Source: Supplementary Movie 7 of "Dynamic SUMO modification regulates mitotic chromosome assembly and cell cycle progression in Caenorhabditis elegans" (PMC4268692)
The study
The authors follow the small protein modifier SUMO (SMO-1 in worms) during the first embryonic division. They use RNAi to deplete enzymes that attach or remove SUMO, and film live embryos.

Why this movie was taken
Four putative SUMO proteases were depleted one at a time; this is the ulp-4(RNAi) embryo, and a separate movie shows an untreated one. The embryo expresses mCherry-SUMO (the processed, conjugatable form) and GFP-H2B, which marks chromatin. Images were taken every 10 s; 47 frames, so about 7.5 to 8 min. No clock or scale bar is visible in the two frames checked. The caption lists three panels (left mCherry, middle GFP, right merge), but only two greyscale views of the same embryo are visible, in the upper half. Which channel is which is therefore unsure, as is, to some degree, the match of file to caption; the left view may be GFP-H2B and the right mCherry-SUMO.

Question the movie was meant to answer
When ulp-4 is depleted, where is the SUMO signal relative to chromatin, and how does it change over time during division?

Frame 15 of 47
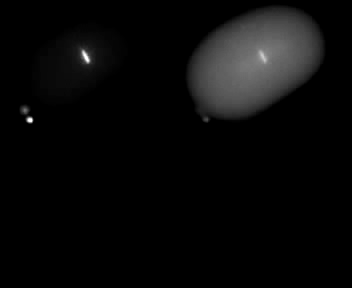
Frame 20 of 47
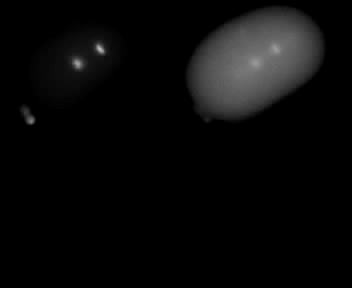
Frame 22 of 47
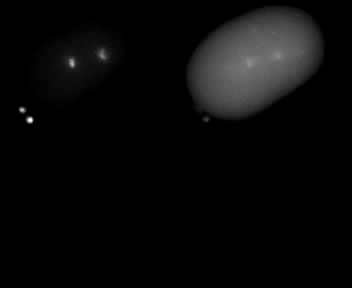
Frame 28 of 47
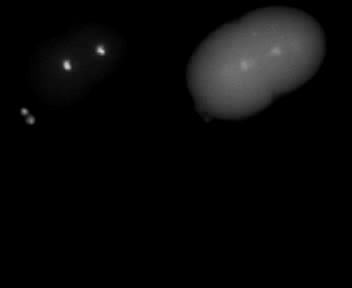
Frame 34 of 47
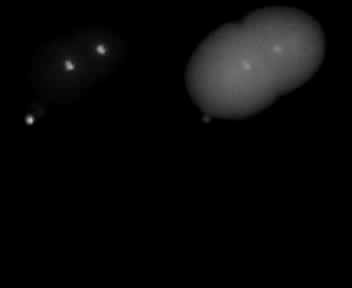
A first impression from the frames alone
SUMO leaves anaphase chromatin in two phases: a quick partial loss, then a long plateau. Frames: SUMO is a sharp bar on the plate at frames 15-16, drops to weaker blurred spots on both sets by frames 18-22, then stays visible on both sets with little further loss until about frame 36. The earlier notes put the plateau near half the metaphase SUMO-to-histone ratio. Inference: one slow decay would keep falling, so there may be two pools. One is released at anaphase onset without needing much ULP-4, by another protease or by dissociation of a conjugated protein. The other stays bound unless ULP-4 removes it. A simple rate defect does not predict a plateau. Focus changes limit the precision, and the depletion may be partial.

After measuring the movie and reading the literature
SUMO lingers on separating chromosomes without ULP-4
In the one filmed worm embryo depleted of the enzyme ULP-4, the tag protein SUMO left separating chromosomes slowly and then held at about half its peak for over a minute, but two normal embryos show the same fall-then-flat shape, so it does not show two SUMO pools.

What is missing comes first: there is one ulp-4 embryo with SUMO and histone markers, no co-depletion of a second protease, and no block of conjugation in anaphase. The cause of the plateau is untested.

SUMO coats the metaphase plate of the worm zygote and is normally stripped as sister chromatids part. The first reader proposed two steps without ULP-4, a quick loss then a long plateau, and inferred two SUMO pools.

The plateau is there, in 1 of 1 embryo and on both chromatid sets. SUMO over H2B peaks near 0.40 at frame 17, falls to 0.23 by frame 25 and stays at 0.21-0.23 to frame 34. With haze and midzone removed, chromatin-shaped SUMO holds at 0.16, half its peak of 0.32. It is not GFP leaking into the red channel: ubc-9-depleted chromatin gives about zero. Bleaching is small.

The quick first loss is not there as described. Summed SUMO is undiminished at frames 17-18; the blur at frames 19 and 22 is mostly focus, as H2B dims too. The fall is smooth over about 80 s, and refilling starts at frame 34.

Both untreated embryos (2 of 2) also fall and then stay flat until refilling, so the shape is not special to ulp-4 depletion. In Movie 6 the fall is twice as fast (18 s against 35 s) and the floor is 12-15% of peak. Movie 2 is less clear: its floor is 22-25% of plate peak but 0.57 of its first two-set frame, near ulp-4's 0.53, and its H2B is saturated. The contrast in level therefore rests mainly on one control. Refilling is later in ulp-4, about 180 s against 100-110 s, in line with delayed mitotic exit.

The fits are split. A single decay alone fails. A single slow decay plus refill matches the chromatin-shaped curve as well as a floor does (BIC -26.3 against -26.1), while the plain ratio favours a floor over frames 17-37 but not to frame 40. Two pools are neither required nor excluded. Retained AIR-2 is a plausible carrier, but was not filmed with SUMO in ulp-4 embryos and dims in Movie 13.

The paper reports slower removal, plotted to 50 s in four embryos and still falling; the later flat stretch is in its movie but not plotted. My searches found no later report; the nearest opened work, PMC6138424, concerns ULP-1 on meiotic rings. What remains new is a modest extension of the paper's own result.

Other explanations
Likelihoods overlap, since 2 and 3 are compatible with the best explanation and with each other.

1. Two SUMO pools (the reader's reading), about 15%. For: floor models fit better unless refill is modelled, and on the plain ratio over f17-37 even then; on SUMO/cytoplasm from f18 a two-phase decay wins (BIC -93.1 against -88.2), though its fast step is only the f18-19 interval, where focus dips; ULP-4 trims SUMO chains in vitro (Fig. 4d). Against: 2 of 2 untreated embryos show the same shape, no fast step in the H2B-corrected ratio, a floor is not needed by the coefficients, and ulp-1, 2 or 5 depletion alone changes nothing (Fig. 4b). Co-depletion: not run.

2. Retained carrier (AIR-2 or partners), about 35%. For: AIR-2 midzone/DNA ratio stays about 0.3-0.4 to 90 s in ulp-4 (Fig. 6d); AIR-2 is visible on both sets in 1 of 1 ulp-4 AIR-2 movie; metaphase SUMO needs AIR-2. Against: in that movie AIR-2 dims steadily and midzone fibres appear; AIR-2 and SUMO are not filmed together in ulp-4.

3. Steady state of continued conjugation and residual protease, about 25%. Untested in any movie.

4. Focus or bleaching making the plateau, under 5%: both sets agree, H2B is steady at f23-33, cytoplasm falls only about 10%. Focus does make the blurred look at f19 and f22.

5. GFP bleed-through or haze as main cause, under 5%: ubc-9 control near zero, null about 550 units.

6. Midzone spill: real in Movie 6, but the rod fit leaves the ulp-4 plateau at 0.16.

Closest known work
PMC4268692 (source, opened) is nearest: same markers, slower SUMO loss in ulp-4, n=4 to 50 s. Left as new: only the later course in its own Movie 7 (about 80-170 s), one embryo.

PMC6138424 (opened, passages): in oocyte meiosis ULP-1 is implicated in removing SUMO from ring complexes to disassemble them at anaphase; ulp-4 depletion did not change ring SUMO intensity before anaphase and gave variable anaphase effects. Same: more than one protease acts, SUMO is remodelled at anaphase. Differs: meiosis, rings, no kinetics on mitotic chromatin. It also stains ULP-1 on mitotic metaphase chromosomes, which keeps another protease possible.

PMC6679583 (opened, but only abstract-level passages returned): GEI-17 and ULP-1 control BUB-1 SUMO in meiosis. Differs in stage and protein.

PMC9913629 (not opened, abstract): human Aurora B-SUMO at centromeres declines from anaphase. Same direction, no protease plateau.

PMC6726658 and PMC6981222 (not opened, abstracts): SENP6, human relative of ULP-4, acts on poly-SUMO and centromere proteins. Abstracts give no anaphase kinetics.

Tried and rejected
Peak brightness alone: rejected, follows focus (f19, f22). SUMO over cytoplasm without H2B: noisier for the same reason; from f18 it favours two phases, but the fast step is one interval at the f19 focus dip. Movie 2 as a precise kinetic control: weak, H2B saturated at 255 in most frames, and its relative floor of 0.57 does not separate it from ulp-4. Movie 6: frames 1 and 2 gave identical values, and f14 is out of focus. Bi-exponential decay: no gain over one exponential plus floor on S/H. Bleed-through, null positions and midzone rod: do not account for the plateau. Two pools against decay plus refill: undecided to unfavourable. Movies 8 and 13 were viewed, not measured.

